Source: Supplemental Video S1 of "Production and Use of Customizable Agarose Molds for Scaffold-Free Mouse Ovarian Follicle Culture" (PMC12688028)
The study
A methods paper on making agarose molds with microwells and using them to culture isolated mouse ovarian follicles without a scaffold, alongside the established method of encapsulating follicles in alginate hydrogel. Follicles are multilayer secondary follicles (about 150-180 µm at the start) from prepubertal CD-1 mice.

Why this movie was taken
To compare the two culture formats under timelapse imaging. Left panel, labelled Alginate: follicles encapsulated in alginate (0.5% in the paper's comparison). Right panel, labelled Agarose: follicles seeded in separate microwells of a 1.5% agarose mold (about 10 per mold), open at the top and submerged in growth medium. There is no fluorescent marker; the follicles are the small pale bodies. The paper's setup is a handheld microscope inside a standard incubator. The movie covers the first 24 h of culture; no clock is printed. The protocol gives 30 min between images, but the interval for this movie is not stated. Scale bars: 1,000 µm (left), 400 µm (right), so the panels differ in magnification.

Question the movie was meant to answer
How do follicles in each culture format appear and behave over the first day, and how suitable is each format for automated timelapse analysis?

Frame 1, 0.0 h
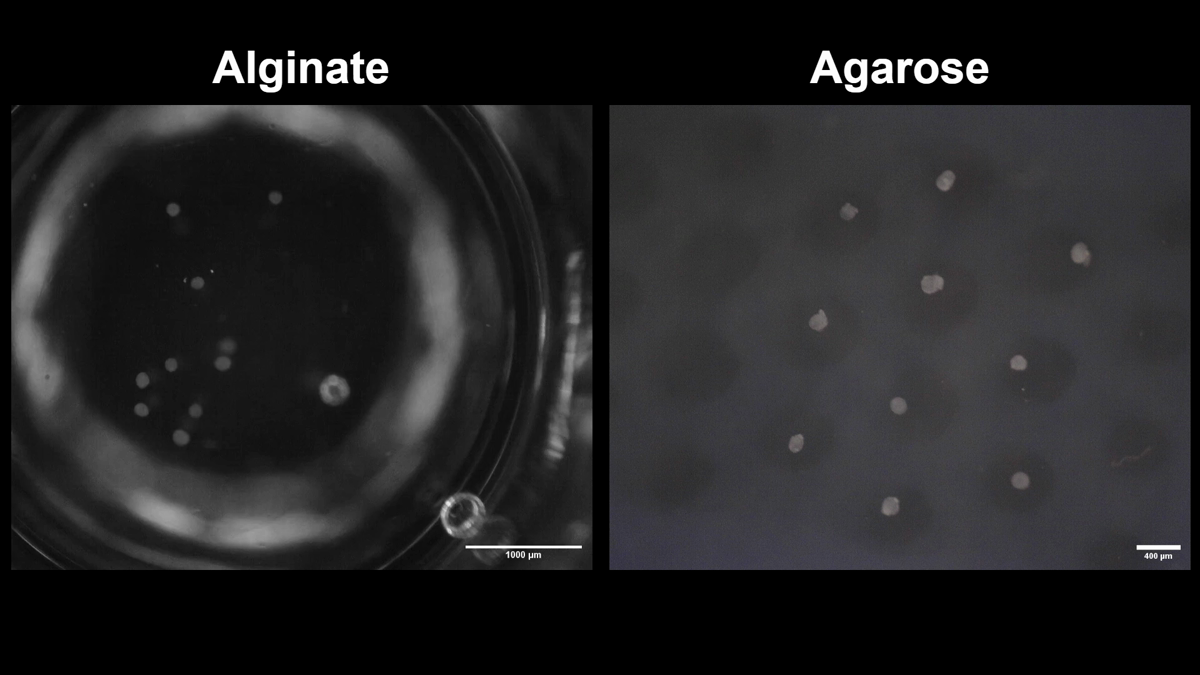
Each pale body is a secondary ovarian follicle, an oocyte wrapped in several layers of granulosa cells inside a basement membrane, with theca or stromal cells probably clinging outside. Granulosa cells feed the oocyte through gap junctions, and the oocyte in turn sends factors such as GDF9 that sustain their proliferation; in culture, FSH typically drives that growth. The unit works only while its spherical architecture holds: on adhesive plastic, granulosa cells can spread away and leave the oocyte exposed. Both formats prevent this, alginate by surrounding the follicle with a soft gel, agarose by offering a surface cells cannot grip. The movie asks how the follicles fare and how trackable they stay over the first day.

At the start, about ten follicles are visible in each format, all compact. In alginate they are smooth and round and lie at different depths, since one is blurred beside a sharp neighbour; several sit close enough to exchange secreted signals. The larger ring-shaped body is probably a bubble. In agarose, follicles sit singly in their wells, some with knobbly outlines, probably residual stroma or theca left by isolation. Oocytes are not resolved at this magnification, so their health cannot be judged.

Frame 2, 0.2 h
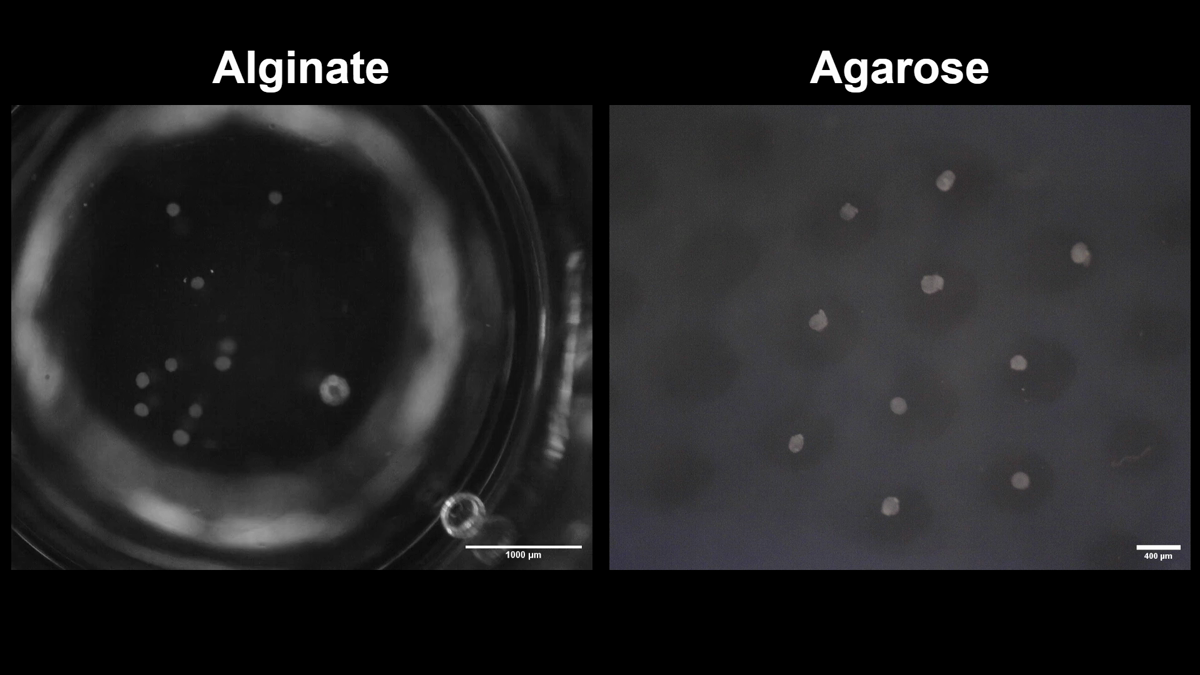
The follicles cannot yet be followed, because both panels still show the image recorded at the start. The protocol's 30 min between images is longer than the 12 min between movie frames, so one image is held over several frames. This stillness is therefore no evidence that gel or microwell holds a follicle in place. Little biological change is expected anyway: granulosa cells typically take many hours to divide, so minutes of proliferation would add far too little volume to resolve here.

The held image does define the starting state in agarose. Two follicles low in the group are smooth and round, as expected of a clean basement membrane, whereas others carry knobs, and one near the middle is two-lobed. The knobs are probably attached theca or stromal tissue, although a lobe could also be a second small follicle stuck to the first. No granulosa cells are spreading outward, but it is far too early to credit the non-adhesive surface for that.

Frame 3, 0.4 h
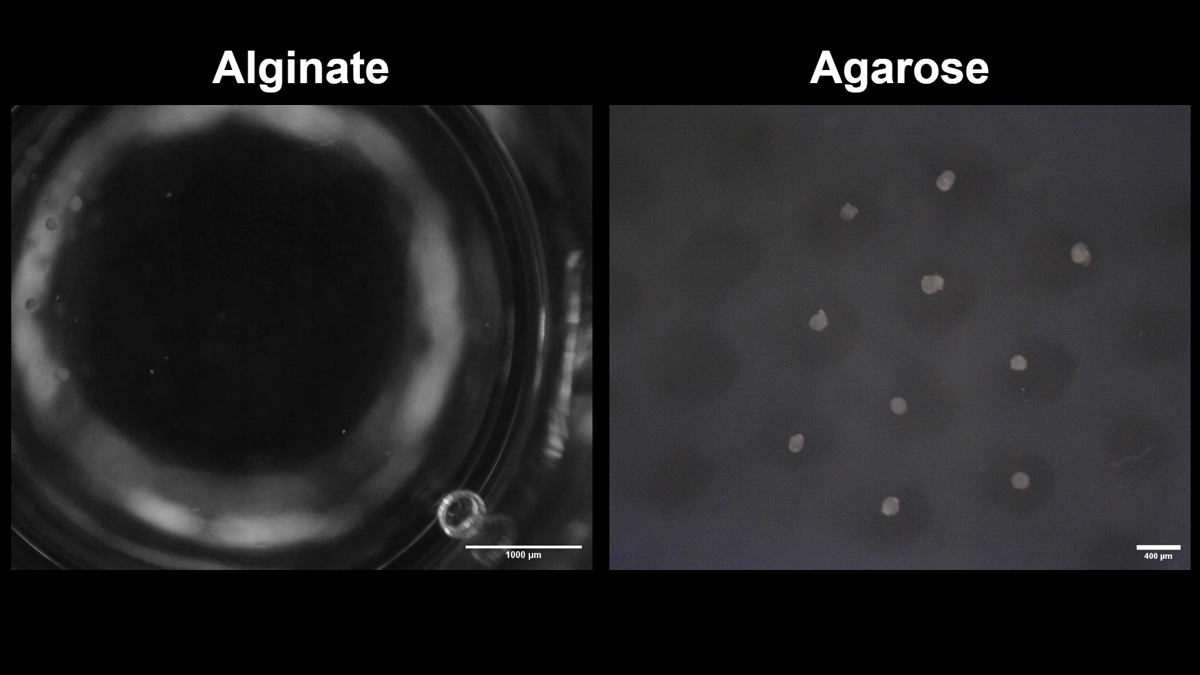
The alginate follicles have left the middle of the well together because the gel that holds them has slid sideways and spun by about half a turn between one recorded image and the next. Seven rounded bodies now lie along the well's left edge, some of them faint against the bright rim. Turning the starting arrangement by about 175 degrees places seven of the original ten on them to within a follicle's diameter, so these are the same follicles, still held in one gel. The same turn would carry the other three and the ring-shaped body out of view, as expected if the ring is a bubble in that gel. Follicles cannot crawl so far, and the well wall stays put, so the dish has not shifted. A disturbance of the medium or handling is the likely cause; which way the gel spun cannot be told from two images.

So alginate can support a follicle's shape without fixing its place in the well, and the disappearance is no sign of death. The agarose panel still holds its first image, so it offers no comparison yet.

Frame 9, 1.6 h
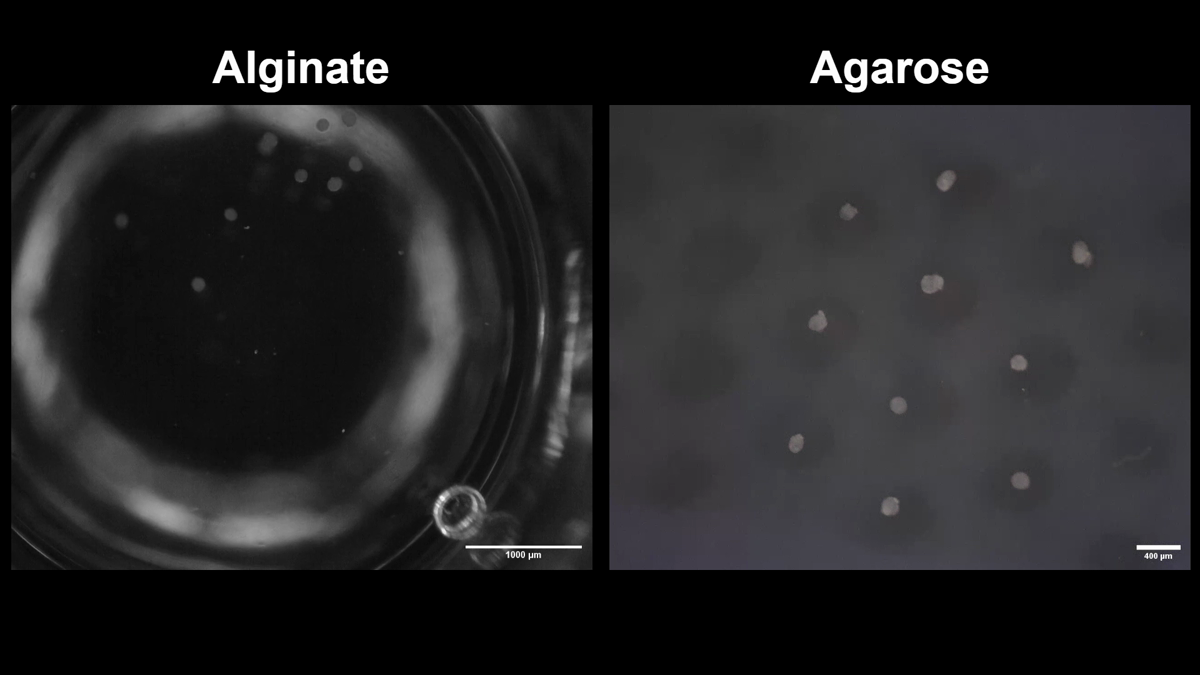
The alginate follicles are back in view because their shared gel has moved twice more. By 1.0 h it had carried them from the left edge toward the upper edge; the smallest turn that fits is about 60 degrees clockwise. By 1.6 h it had swung back counterclockwise by about 13 degrees, and six sharp follicles kept their spacing to within about 10 µm, as bodies locked in one gel would; follicles floating free would have drifted apart. Individual escape is therefore unlikely. The reversal suggests irregular disturbances of the medium rather than one steady current. The apparent pauses between moves are only the half-hour gaps between recorded images, so they do not show that the gel came to rest.

About nine bodies are visible, still round and compact, so the earlier disappearance was not tissue loss. One is larger and elongated, perhaps two touching follicles.

In agarose, newly recorded images give the first real comparison. All ten follicles keep their wells, none moving more than about 15 µm, and their knobs stay on, so these are probably attached tissue. No granulosa outgrowth is visible.

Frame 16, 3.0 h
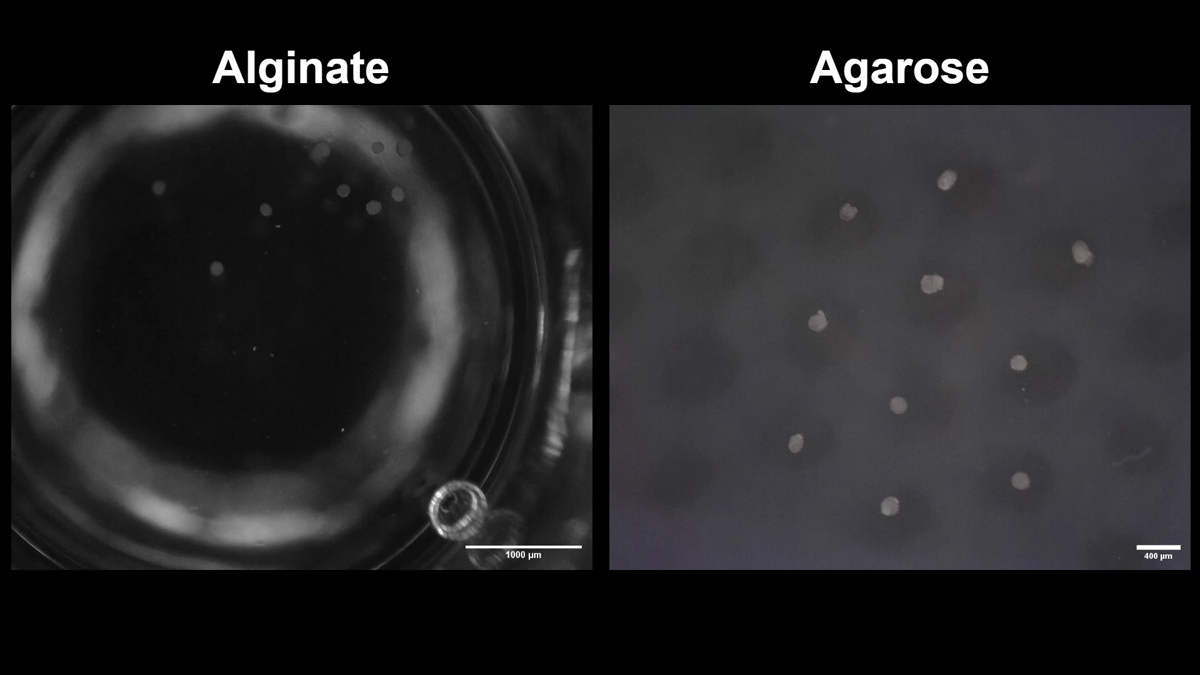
The alginate follicles are passengers on a gel that is turning around the well. Over this interval, all nine visible bodies swept clockwise together by about 15 degrees around a pivot near the well's middle, reversing the counterclockwise swing just before. Widely separated follicles kept their spacing to within 10 µm, and a speck beside one travelled with them, so the gel rotates as a unit. The turn was recorded in two steps, about 6 degrees by 2.4 h and 8 degrees by 3.0 h; as each image comes only every half hour, it may have been either gradual or jerky. Medium currents or slight vibration are likely drivers, and the change of direction favours irregular ones; the follicles have no shared motor.

They stay round and compact. Those crossing the bright rim look dark only because of their backdrop, which could confuse automated detection without indicating tissue damage.

The ten agarose follicles keep their wells, with no clear fragmentation or granulosa outgrowth, so each remains identifiable by position alone.

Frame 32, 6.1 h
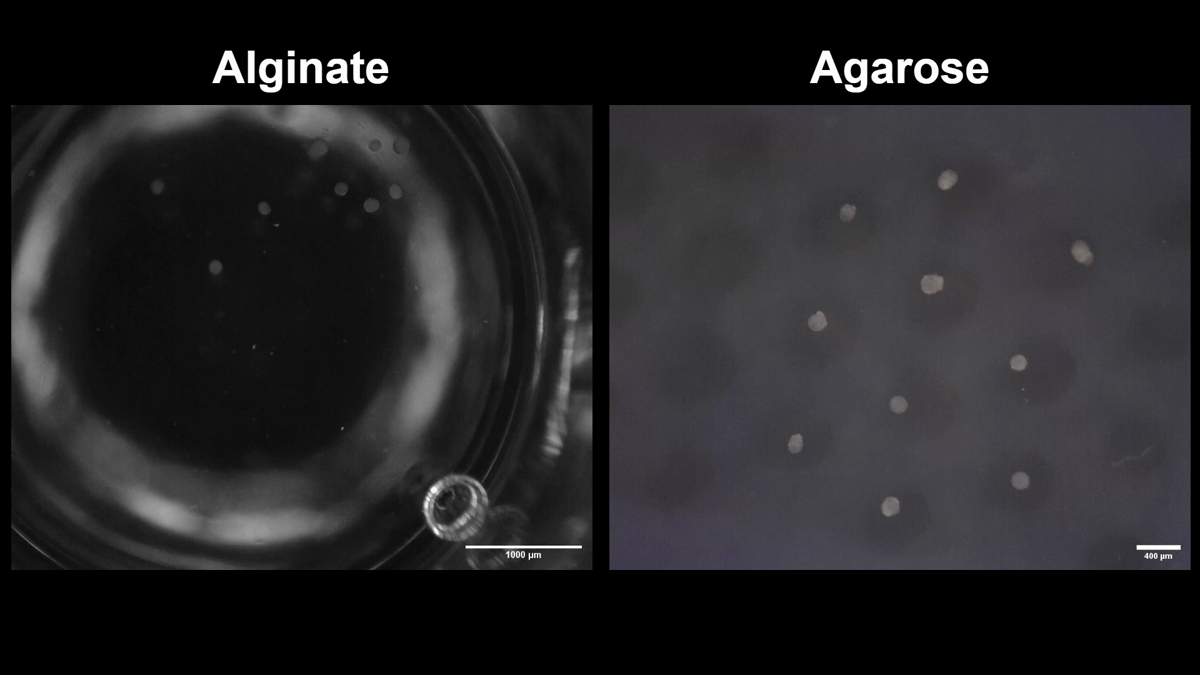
The alginate gel has come almost to rest. After the earlier swings, its nine visible follicles shifted together by only about 20 µm, roughly a sixth of the 115 µm diameter that the scale bar gives them, and kept their spacing. As several successive images agree, this rest is real. The gel has probably settled against the well or the medium has calmed, so alginate can hold follicles in place for hours once undisturbed.

In agarose, some follicles are tidying their surfaces. The knob on the follicle left of centre now reaches about 30 µm beyond its body instead of 43, and the cleft in the two-lobed follicle is shallower. With no surface to grip, attached theca or stromal cells probably pull on one another through cadherin contacts and actomyosin, drawing loose knobs against the follicle. The two-lobed follicle keeps its place and long axis, so rolling explains its change poorly.

All ten keep their wells. Any enlargement is slight, a few micrometres since the start in several agarose follicles, as expected when proliferation has had only six hours. No granulosa outgrowth or breakdown is visible.

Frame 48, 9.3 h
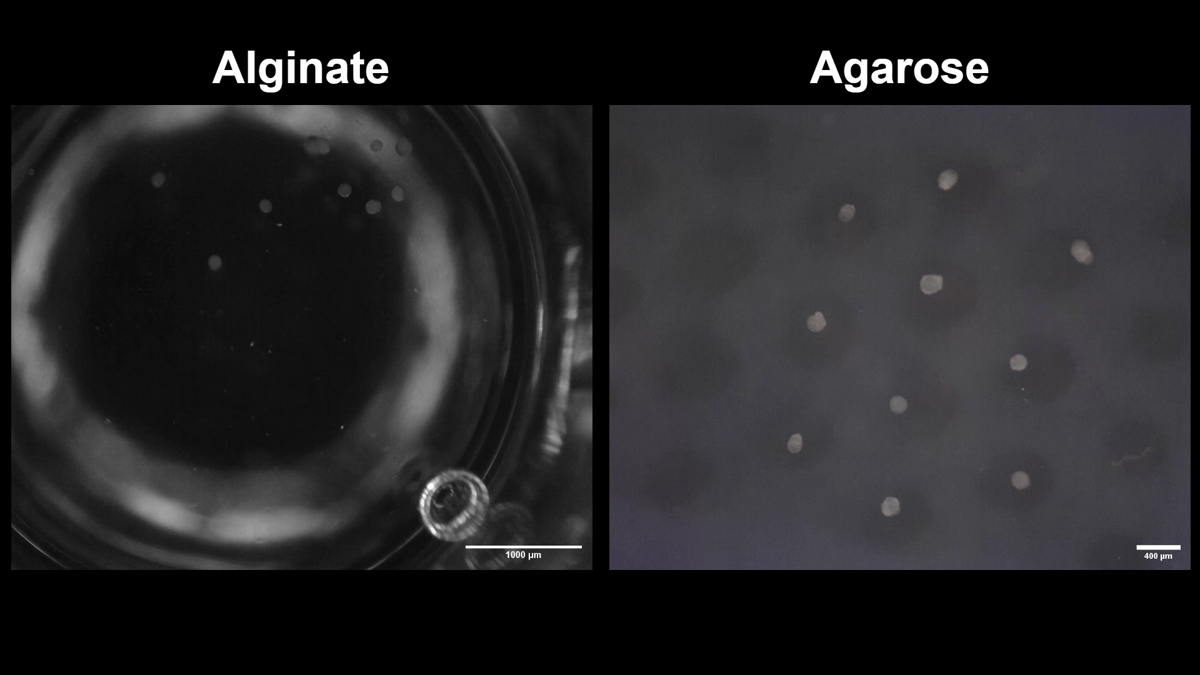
The alginate gel stayed nearly still for most of this interval, then made another small turn after 8.7 h. The follicles nearest the left side rose while those on the right sank slightly, a clockwise rotation of about 2 degrees that moved the outermost by some 60 µm. The gel is therefore settled but not anchored. The larger body near the upper rim changed from roughly round to clearly elongated in the same step. Tissue is unlikely to remodel so abruptly; a slight tilt of the gel probably exposed two touching or overlapping follicles, supporting the earlier suspicion.

In agarose, all ten follicles keep their wells, and the surface tidying goes on slowly. The cleft of the two-lobed follicle has filled further, so its two parts now look almost like one body, while other outlines remain angular or knobbly. Some follicles may also be starting to grow: the two-lobed follicle and the angular one beside two small specks have each widened by about 8 µm since the start. Dividing granulosa cells would do this, although tissue rearranging within the follicle could contribute. No granulosa outgrowth or breakdown is visible in either format.

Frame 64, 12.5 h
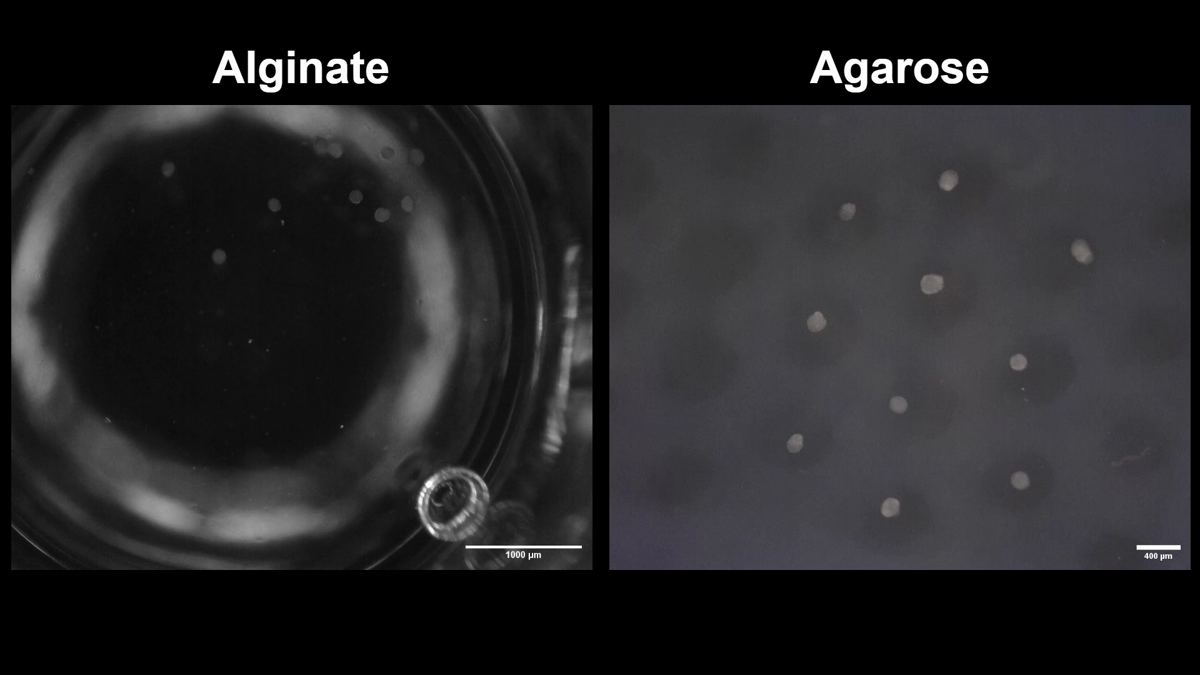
The gel turned the alginate follicles once more, after holding them almost still from 9.3 to 11.9 h. By 12.5 h they had swept clockwise together by about 5 degrees around a pivot near the well's middle, the outermost travelling some 140 µm, a little over one follicle diameter. This larger turn confirms that the gel settles between disturbances without anchoring.

The turn also separated the elongated body into at least two rounded lobes side by side, so it is most likely two follicles touching or overlapping, which brings the count to about the original ten. If they touch, the pair could exchange secreted factors at short range, and software could easily count them as one. Separate microwells avoid both effects.

All ten agarose follicles keep their wells, though one near the top of the group slid about 8 µm. The knob left of centre has drawn in a little further, and the two-lobed follicle's cleft is shallower still, so surface tidying continues slowly. Neither format shows granulosa outgrowth or breakdown, so the follicles have probably kept their architecture through the first half-day.

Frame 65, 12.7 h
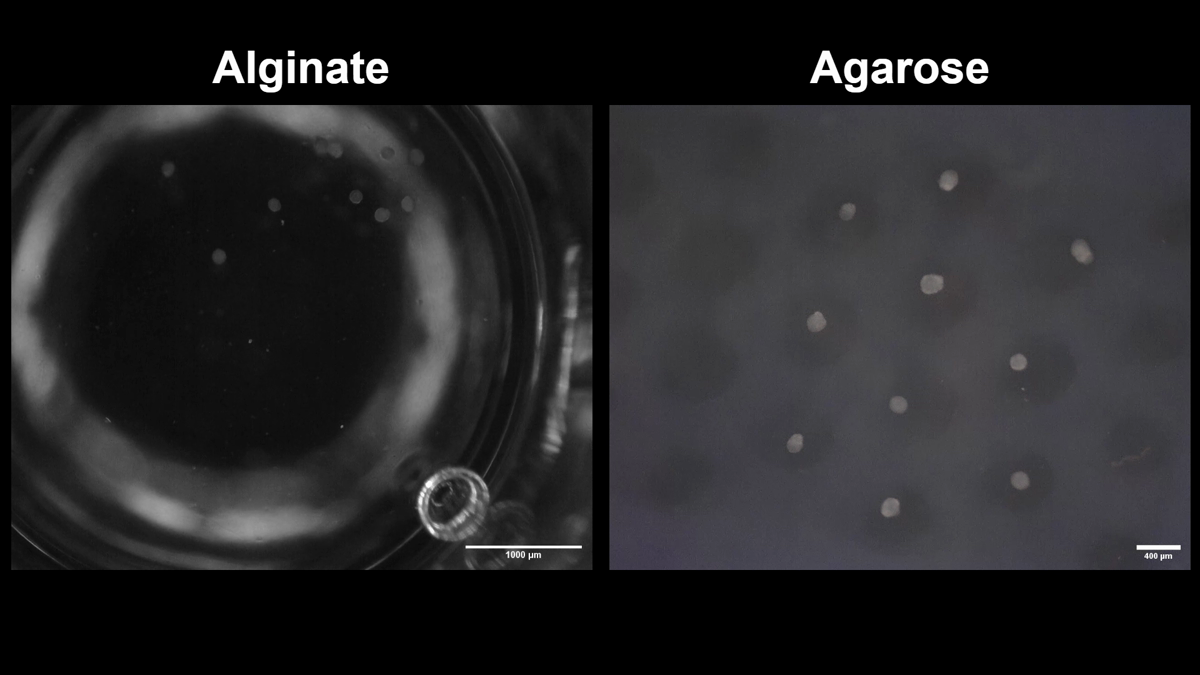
The follicles give no new information here, because both panels still hold the image already shown after the 5-degree turn. The stillness therefore does not show that the gel has come to rest, nor whether it stopped dead or sprang back; only the next recorded image can tell.

The held image does show how the follicles came through that turn. In alginate they are still round and compact, including the touching or overlapping pair, so the turn probably put little mechanical strain on them, as expected if the surrounding gel moved with them. The ten agarose follicles are in their wells with compact outlines. Granulosa cells in both formats may be dividing and exchanging nutrients with their oocytes, but with the oocytes unresolved and no fresh image, this step says nothing about growth or viability.

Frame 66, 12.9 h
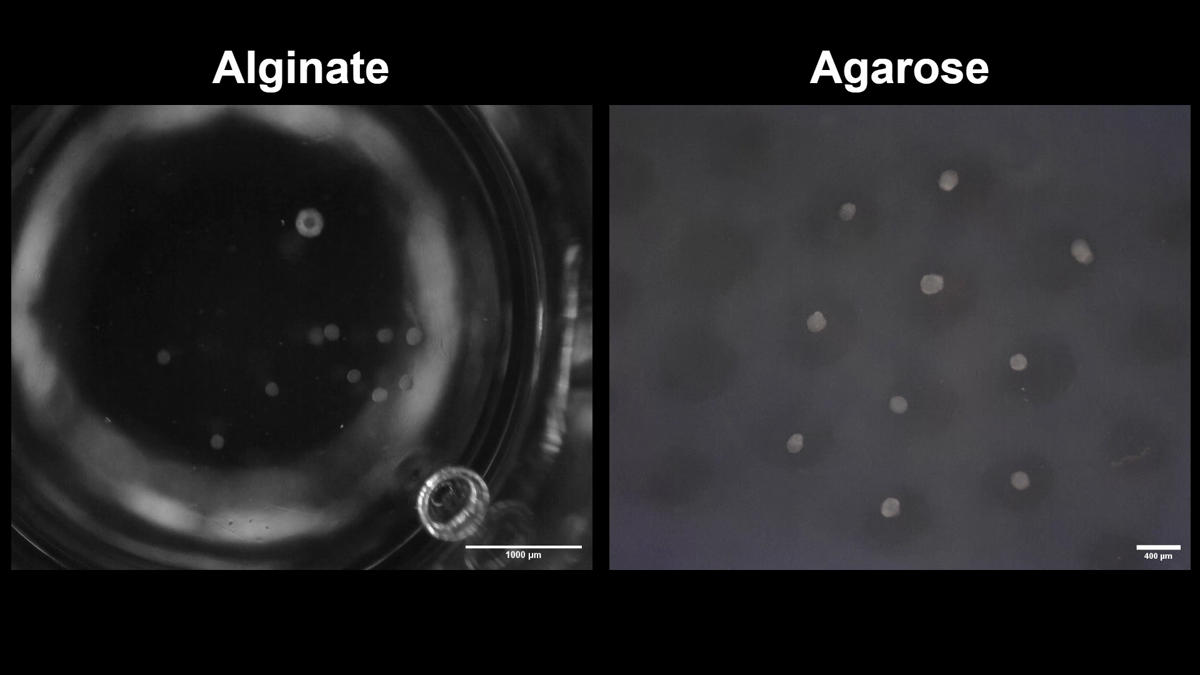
The alginate gel has slid across the well, carrying every follicle about 1.6 mm, roughly fourteen of their diameters, between one recorded image and the next. All ten moved together with their spacing almost intact and only a slight counterclockwise turn, about 2 degrees, so the earlier pivot was not a fixed anchor: the gel can translate as well as rotate. The well wall stayed put, which rules out a shift of the dish. A speck that had earlier travelled with the gel was left behind, so it was probably only resting against it. Medium disturbance or handling probably pushed the gel; follicles cannot migrate so far in concert.

The ring-shaped body has reappeared at nearly the place the starting arrangement of follicles predicts for it, so it is the original bubble, still trapped in the gel.

Away from the bright rim, the elongated body now resolves into two round follicles, one blurred. They lie at different depths, so they may overlap in view without touching, which weakens the earlier case for contact. All ten remain compact.

The agarose panel still holds its previous image.

